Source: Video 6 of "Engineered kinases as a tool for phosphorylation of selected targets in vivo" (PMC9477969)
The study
The authors fuse the constitutively active kinase domain of Drosophila Rok (N-Rok) to small binders of fluorescent proteins, such as the GFP nanobody vhhGFP4, to bring the kinase to a chosen GFP-tagged protein in living fly embryos. Their main target is the myosin II regulatory light chain, Sqh::GFP.

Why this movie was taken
It is a specificity test. Here the GFP-tagged protein is E-cadherin (cadherin::GFP, green), a cell junction protein that is not regarded as a direct Rok target. Left: control, cadherin(shg)::GFP/+. Right: cadherin::GFP with UAS_N-Rok::vhhGFP4 Vi, a genomic insertion of the engineered kinase, driven by engrailed-Gal4 in the posterior compartment of each epidermal segment. Only the green channel is shown. Dorsal views of live embryos from stage 13/14, around dorsal closure, when the epidermis from the two sides moves towards the dorsal midline over the amnioserosa. One frame every 10 min, clock 0 to 710 min, 40× objective. Scale bar 50 µm.

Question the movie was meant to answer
How do dorsal closure and the cadherin::GFP signal compare between embryos with and without the engineered kinase?

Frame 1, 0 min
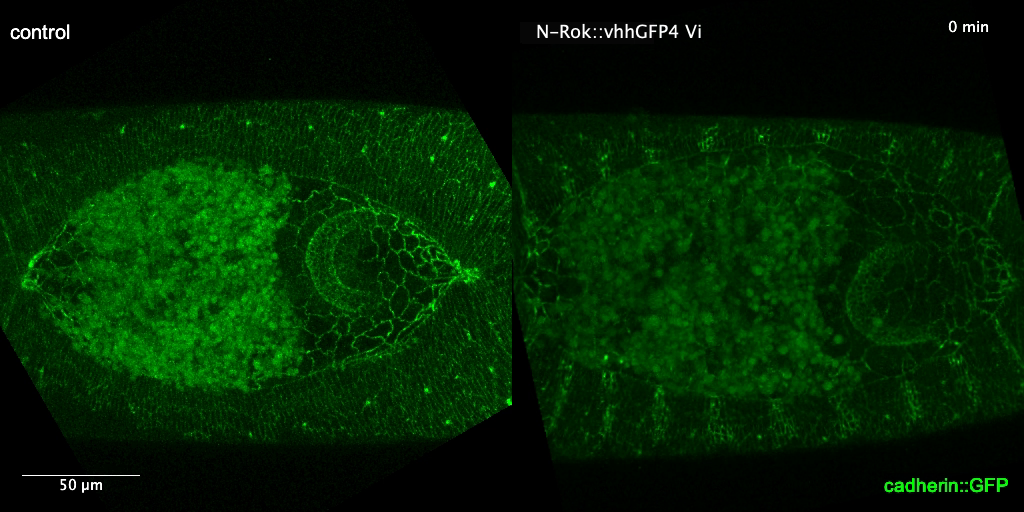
Dorsal closure seals the gap on the embryo's back, where the flat amnioserosa still covers the yolk and gut. In other studies, amnioserosa cells contract apically, an actomyosin cable tightens at the epidermal leading edge, and the two flanks zip together from the canthi. E-cadherin holds neighbouring cells together so that this myosin-driven tension passes across the tissue. Rok normally raises that tension by phosphorylating the myosin light chain. Here the nanobody should bring active Rok to cadherin::GFP in engrailed cells, testing whether kinase delivered to junctions, rather than to Sqh, disturbs closure.

Both embryos are still open. In the control, cadherin::GFP outlines large, irregular amnioserosa cells and narrow, dorsoventrally stretched epidermal cells, and the opening already tapers to a canthus at each end. The granular mass is probably autofluorescent yolk, and the curved, layered wall probably gut beneath the amnioserosa.

The kinase embryo's opening is broader toward its ends, so it may be slightly younger or slower. Its flanks already carry segmentally repeated stripes of stronger cadherin signal, absent from the control and matching the engrailed pattern. The kinase-expressing cells may have constricted and crowded their junctions, or nanobody binding may have stabilised or brightened cadherin::GFP; one frame cannot separate these.

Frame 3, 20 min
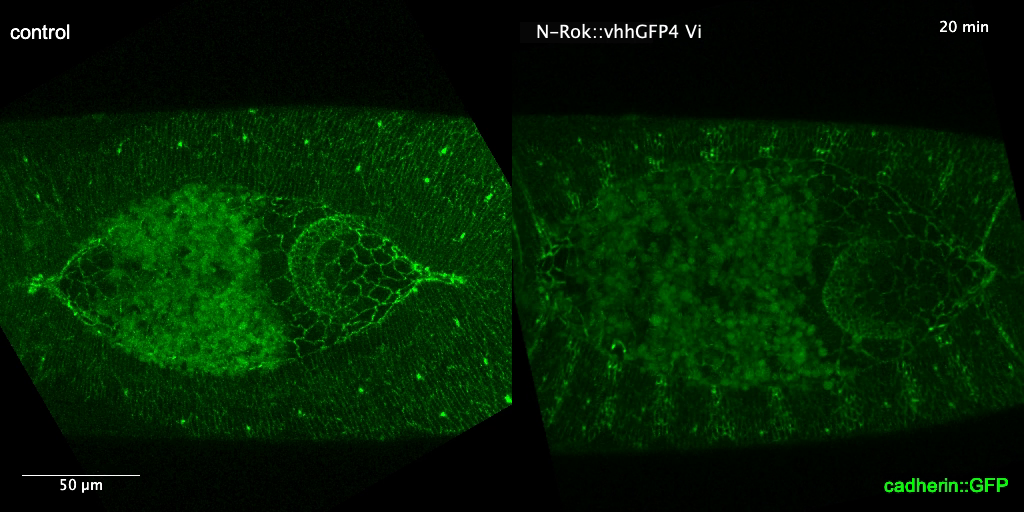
The control is closing quickly, as its two epidermal flanks advance and zip together at both canthi. In 20 minutes the opening narrows by roughly a fifth and shortens from each end. A short, cadherin-rich seam now trails each canthus, where opposing epidermal cells have met and are probably building new adherens junctions. Cadherin also sharpens along the leading edge near the canthi, where the junctions probably carry tension from the actin cable and from amnioserosa contraction. More amnioserosa outlines show as the yolk signal recedes, probably because the yolk sinks or is displaced from the imaged plane.

The kinase embryo advances more modestly. Its flanks move in only slightly, but the end beside the gut changes from rounded to a pointed canthus, so closure is beginning there. That fits a younger embryo, though slowing by the kinase remains possible. The engrailed-like cadherin stripes persist without disrupting the epidermis; a small bright arch at one stripe's leading edge may be local constriction.

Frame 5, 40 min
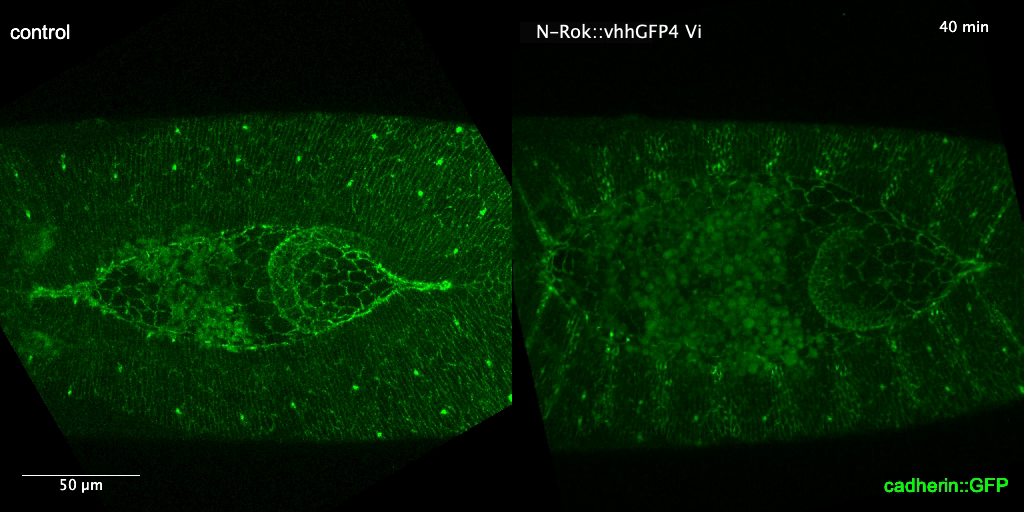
The control is in its fast phase: its flanks advance together and the opening loses about another third of its width, while both canthi move inward and leave longer cadherin-rich seams. Contraction and zipping therefore seem to be working at once. The amnioserosa outlines stay continuous and look smaller and more crowded near the canthi, consistent with apical contraction. The yolk signal keeps shrinking from the edges inward, probably as the yolk drops out of the imaged plane.

The kinase embryo is now clearly closing too. Its flanks have moved in, more epidermis is in view, and the canthus beside the gut has advanced, leaving the start of a seam. It still lags, but its later starting point could explain that. The cadherin stripes lengthen with the advancing flanks and remain continuous with their neighbours, so the engrailed cells keep their adhesion and travel with the sheet. The bright arch noted earlier has faded, which argues against a sustained local constriction there.

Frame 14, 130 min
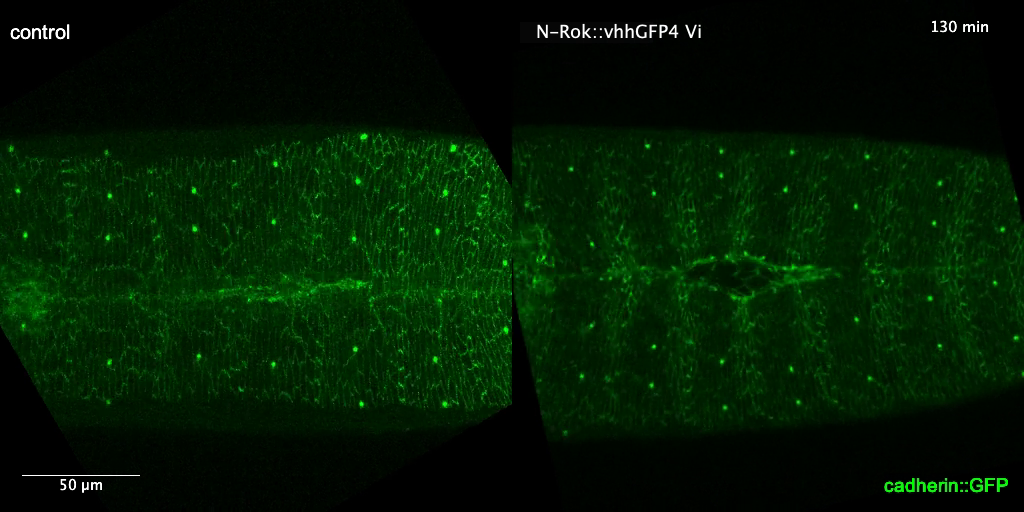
The control finishes sealing its back, and the kinase embryo nearly does. In the control, the amnioserosa cells shrink and crowd until, by about 100 min, the flanks meet. The cadherin-rich seam then fades from its ends inward, lingering longest where closure finished, as fresh contacts probably mature into ordinary junctions. Compacted amnioserosa, probably being internalised, may add to this last bright stretch.

The kinase embryo passes through the same sequence, narrowing to a small eye about 40 µm long while both canthi zip inward. Its opening trails the control's in length by 40-50 minutes throughout. In width it trails by only about 20 minutes until 80 min, lingers near 30 µm from 90 to 110 min and ends about 40 minutes behind. Segments start to lengthen now and also lag: spacing reaches 28 µm at about 80 min in the control and 120 min here. A younger start is therefore the simplest reading, but a brief slowing of late narrowing cannot be excluded.

The stripes approach in register without tearing, although from 100 min the leading edge hangs back in a small notch at one of them. The control epidermis shows faint segmental bands of irregular junctions too, perhaps from the cell intercalation known at segment boundaries during closure (PMC2882433), so part of the pattern may be normal.

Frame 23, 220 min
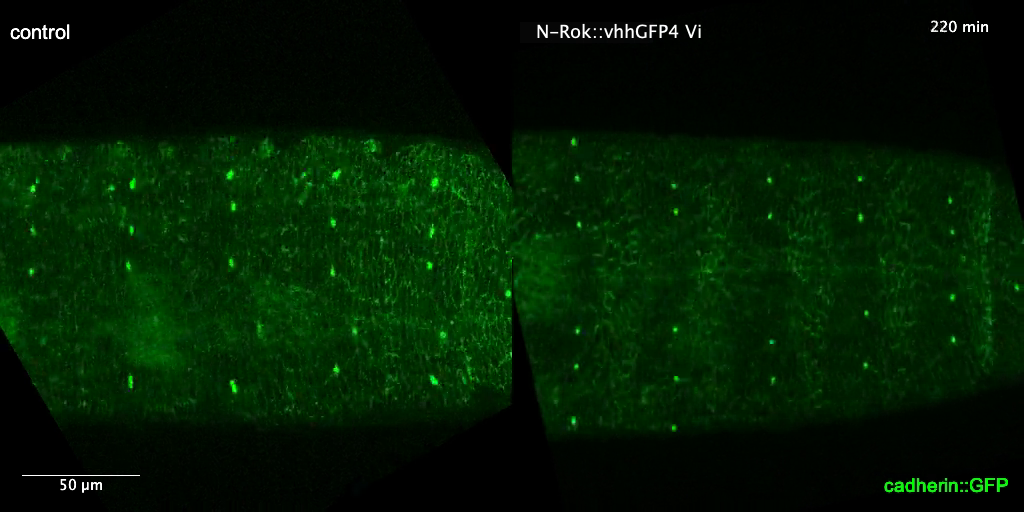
The kinase embryo seals its back between 140 and 150 min, 40 to 50 minutes after the control. Its cadherin seam fades to a faint line by about 190 min, as the control's did, so new contacts mature on a similar schedule with the kinase present. The stripes join in register across the midline and persist without gaps.

Both embryos keep lengthening their segments. Regularly spaced cadherin-rich spots, probably apical junctions of sensory organs, move apart along the body: roughly 36 to 43 µm between rows in the control and 31 to 40 µm in the kinase embryo. Spacing reaches about 39 µm at 150 min in the control and 190 min in the kinase embryo. This separate process trails by the same 40 minutes, which supports a younger start more than a specific closure defect. The epidermis is probably relaxing from its dorsoventral stretch as the body extends.

From about 180 min, the control's spots smear and double, suggesting muscle twitches during scanning; in other studies the first brief, myogenic twitches come at stage 16 (PMC3631234). This motion, and probably cuticle deposition or lower junctional cadherin, may explain the blurring outlines. The diffuse patch beneath the control's midline at 220 min is probably yolk-filled gut shifting into focus.

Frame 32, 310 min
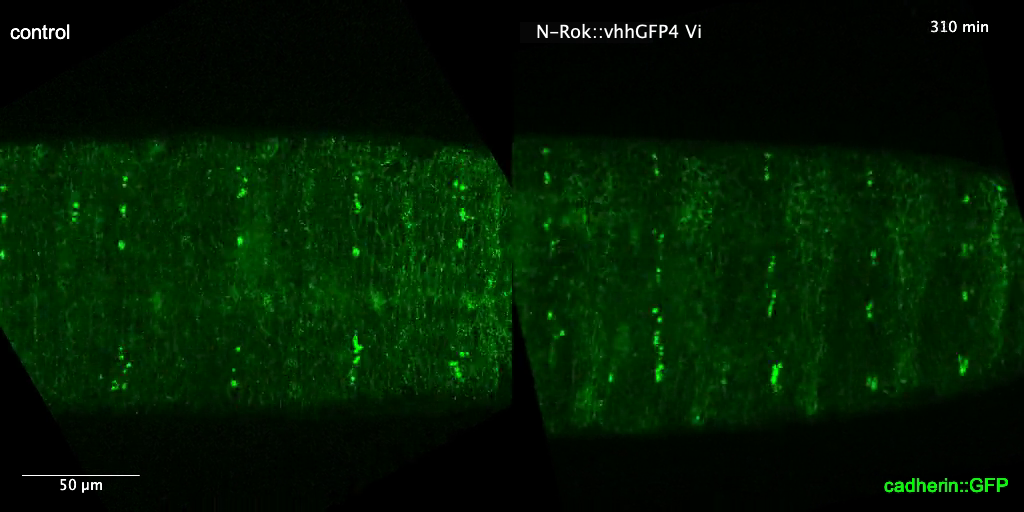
Both embryos keep lengthening their dorsal segments and have begun to move on their own, with no sign that the kinase loosens adhesion. The rows of cadherin-rich presumed sensory-organ junctions spread from about 43 to 44-50 µm apart in the control and from 38-41 to 40-48 µm in the kinase embryo. Since closure is over, this probably reflects epidermal cells relaxing and the body elongating.

The kinase embryo's spots, still single at 220 min, now intermittently break into short chains across the body, first in some rows around 240-250 min and strongly by 300-310 min. The control's did so earlier. The chains come and go, so they are most likely one junction imaged repeatedly as muscles twitch or roll the embryo, not new organs. The later onset fits the younger start and suggests that neuromuscular development proceeds.

The engrailed-like stripes persist and the sheet shows no gap; the faint midline seam is lost. The yolk-like patch beneath the control shifts and fades, probably as the gut moves.

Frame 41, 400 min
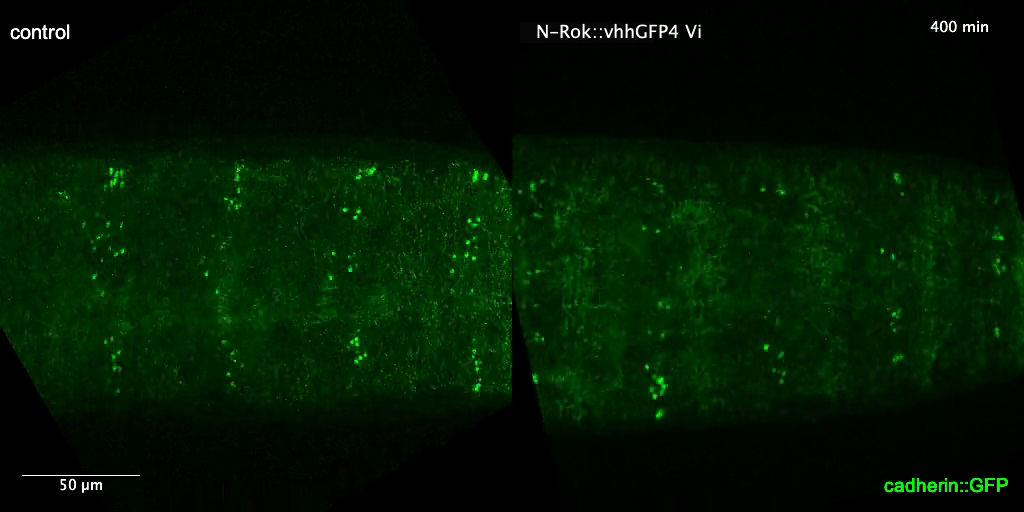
Both embryos are now moving more, while segment lengthening nears its end and the epidermis stays intact. In the control, the sensory-organ junctions scatter along the body as well as across it, most widely around 360-370 min, then form fewer clusters. A chain of almost evenly spaced spots appears in the kinase embryo at 360 min and is gone by 370. This strengthens the view that single junctions are being recorded repeatedly as muscles shift the body, probably now shortening it as well as rolling it.

The control's rows stay about 50 µm apart, while the kinase embryo's reach roughly 43-53 µm, so it is probably catching up, though movement blurs these values.

The control's narrow cell outlines break into speckle from about 360 min, probably through motion and cuticle deposition, with lower junctional cadherin possible. The engrailed-like stripes look blurrier but keep about the same contrast with the cells between them as at 310 min. They show irregular outlines without a lasting gap, so prolonged kinase recruitment has neither erased the cadherin difference nor visibly broken adhesion.

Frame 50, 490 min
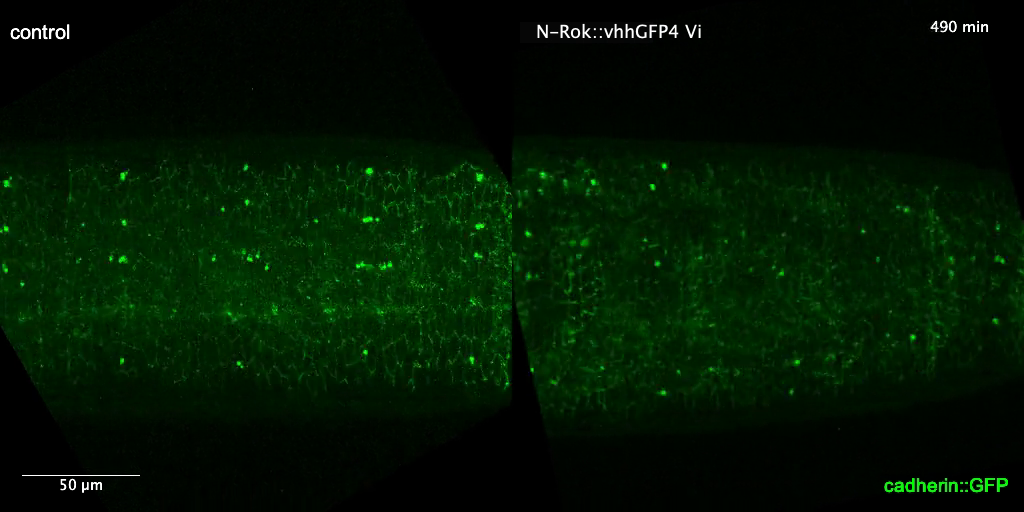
The control passes through a burst of movement and then a quieter spell, and its epidermis proves to be intact. Its sensory-organ junctions scatter most around 420-440 min, then mostly settle to a few spots per row. From about 460 min, sharp cadherin outlines of narrow, dorsoventrally long cells reappear. The speckle at 360-400 min was therefore probably mainly motion during scanning, since lasting cadherin loss or cuticle masking would not reverse like this. Even with clear outlines, the control shows no stripes comparable to the kinase embryo's: its segmental contrast is at most about a third as strong. A normal segment pattern alone is therefore an unlikely cause of the kinase embryo's stripes. Brief doubled spots at 480-490 min show that twitching has not stopped. Rows remain about 50 µm apart, so segment lengthening has levelled off. A faint midline line is probably the old seam or the forming heart beneath it.

The kinase embryo seems to be at an earlier point. Its striped cells show clear outlines around 440 min, then blur among scattered spots by 460-480 min. Stripe remnants persist at 490 min without a gap, so adhesion still holds; the weaker outlines probably reflect movement rather than the kinase.

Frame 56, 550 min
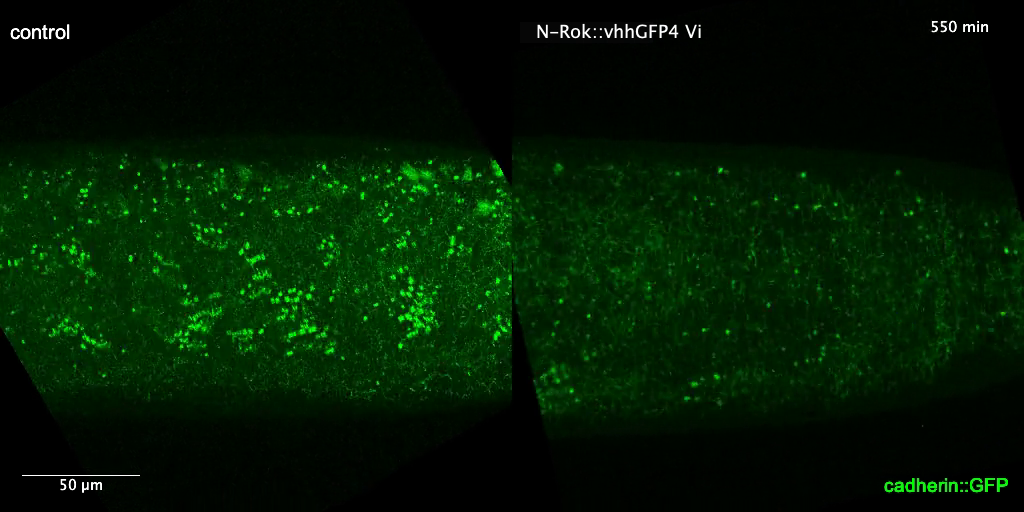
The control enters its strongest burst of movement so far, while the kinase embryo alternates between rest and twitching and shows an intact epidermis. In the control, outlines dissolve into speckle by 500 min and sensory-organ junctions scatter; at 550 min each segment carries dozens of copies, some in parallel chains. Probably the muscles now drive larger, repeated movements. In other studies, fly embryos pass from isolated twitches through a long, mostly quiet period to active peristalsis before hatching (PMC10713690).

In the kinase embryo, outlines return at 510-520 and 540 min and blur between and after. At 540 min one sensory-organ junction per segment is repeated in similar clusters across five segments, so the body probably shifted as a unit. Rows lie about 51 µm apart in the broader part and 40 µm toward the tapered end, so lengthening has probably levelled off.

Between bouts, the cadherin-rich stripes are continuous with larger polygonal neighbours, and they contrast with them as strongly as they did before the bouts began. Their loss during each bout is therefore mostly motion. After nine hours, the kinase has still not visibly broken adhesion.

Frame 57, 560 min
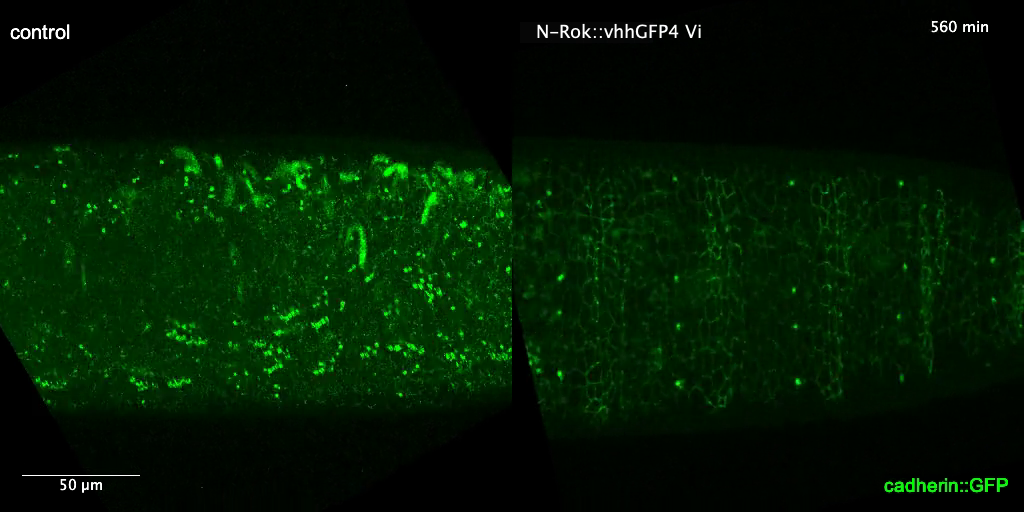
The kinase embryo drops back into rest while the control stays in its strong bout of movement. With the muscles quiet, the kinase embryo's sensory-organ junctions return to single spots, and cadherin sharply outlines a continuous epidermis. In each segment the stripe is a narrow band of small cells with strong junctions, running across the dorsal midline without a break and joined to larger, dimmer neighbours. After more than nine hours, the stripe cells therefore keep organised junctions, though their stronger signal could still reflect crowding, cadherin stabilisation or brightening by the nanobody. Stripes and rows lie about 50 µm apart in the broader part and just under 40 µm toward the tapered end, so segments really are shorter there.

In the control, copied junctions now gather toward one flank, while thick, hooked structures appear near the other and one nearer the midline. The body has probably rolled, bringing lateral or deeper tissue, perhaps tracheal branches, into the scan; new epidermal structures would hardly form in ten minutes.

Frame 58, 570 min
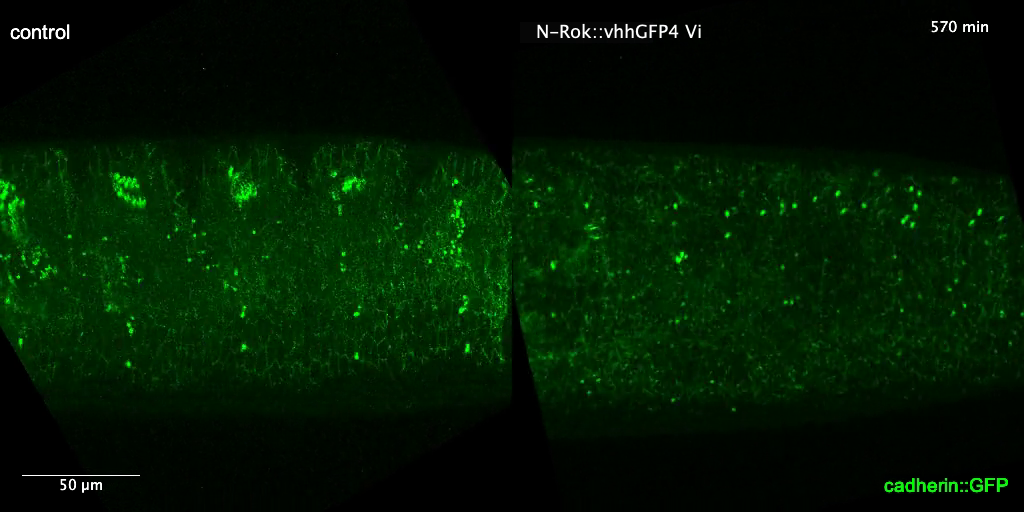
The two embryos swap states: the control's strong bout eases while the kinase embryo starts moving again. In the control, sensory-organ junctions near one flank are back to one or two spots per segment, about 48 µm apart, and fragments of narrow cell outlines return. Near the other flank, junctions are still copied into compact clusters that match from segment to segment. Probably that side was still twitching in a shared rhythm, or movement coincided with only part of the scan. Dark notches between segments along this flank may be segmental grooves, perhaps deepened by muscle contraction. The hooked structures have gone, so they were transient views or motion-drawn shapes; my tracheal suggestion remains unproven.

In the kinase embryo, the sharp stripes of 560 min dissolve into speckle, and spots scatter along the body near one flank. Stripe loss within ten minutes, as in earlier bouts, most likely reflects muscle movement rather than junction breakdown, though adhesion cannot be judged until it rests.

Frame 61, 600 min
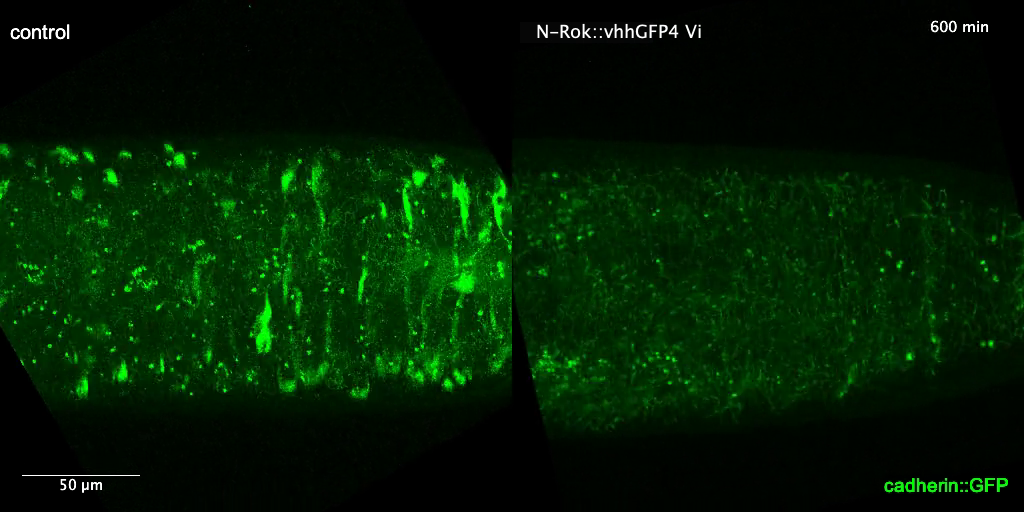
The control swings from movement to rest and back into its most vigorous bout yet, while the kinase embryo gradually quietens. The control's sensory-organ junctions scatter into copied clusters at 580 min. By 590 min they are mostly small groups, and cadherin outlines narrow cells toward both flanks, so its epidermis is still intact. At 600 min, very bright streaks run across the body, with blobs along both flanks and a diffuse patch near the midline. This is too sudden for new tissue. Strong muscle contractions have probably rolled or folded the body and brought deeper cadherin-rich tissue or infolded epidermis into the scan. The streaks lie closer together than the roughly 50 µm segments, so some may be copies of one structure; their identity is unclear.

In the kinase embryo, cadherin outlines return from 590 min, and a stripe toward the tapered end is again nearly continuous across the body. Copied spots persist in the broader part. The outlines lost at 570 min have thus partly recovered, supporting movement rather than junction breakdown.

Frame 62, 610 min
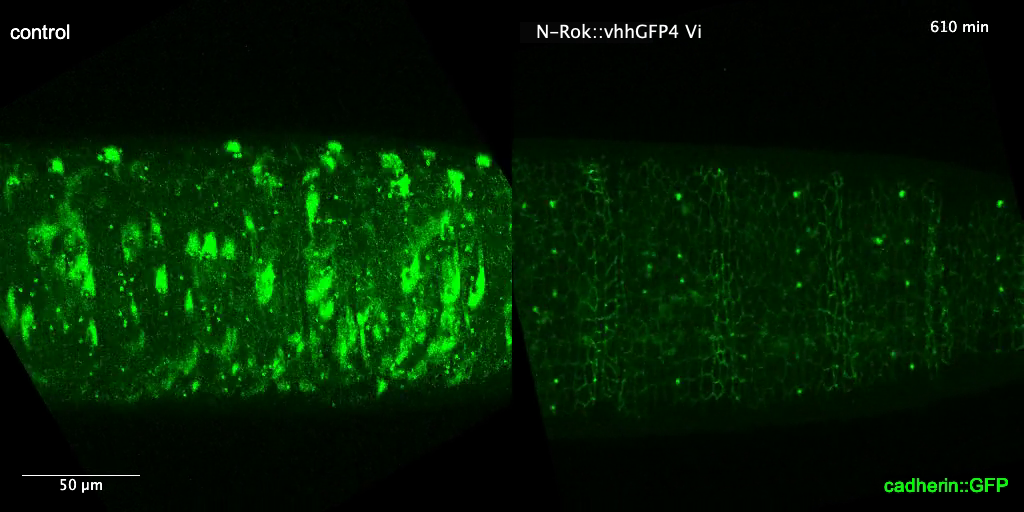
The kinase embryo comes fully to rest, while the control stays in its vigorous bout. With its muscles quiet, the kinase embryo's sensory-organ junctions return to single spots, and cadherin outlines closed cells again. Four stripes of small, strongly outlined cells cross the back, joined to fainter neighbours without a gap. The speckle of 570-600 min was therefore movement, and after ten hours the engrailed-like cells still adhere. Rows lie about 51-53 µm apart in the broader part and 40-46 µm toward the tapered end, so segment length has not changed since 560 min.

In the control, the large bright bodies persist but change shape and position, now filling much of the back, some hooked around dark centres. Similar bodies side by side suggest one structure recorded repeatedly during contractions. Deeper tissue or infolded epidermis remains likely, but its identity and the state of the junctions cannot be judged until the embryo rests.

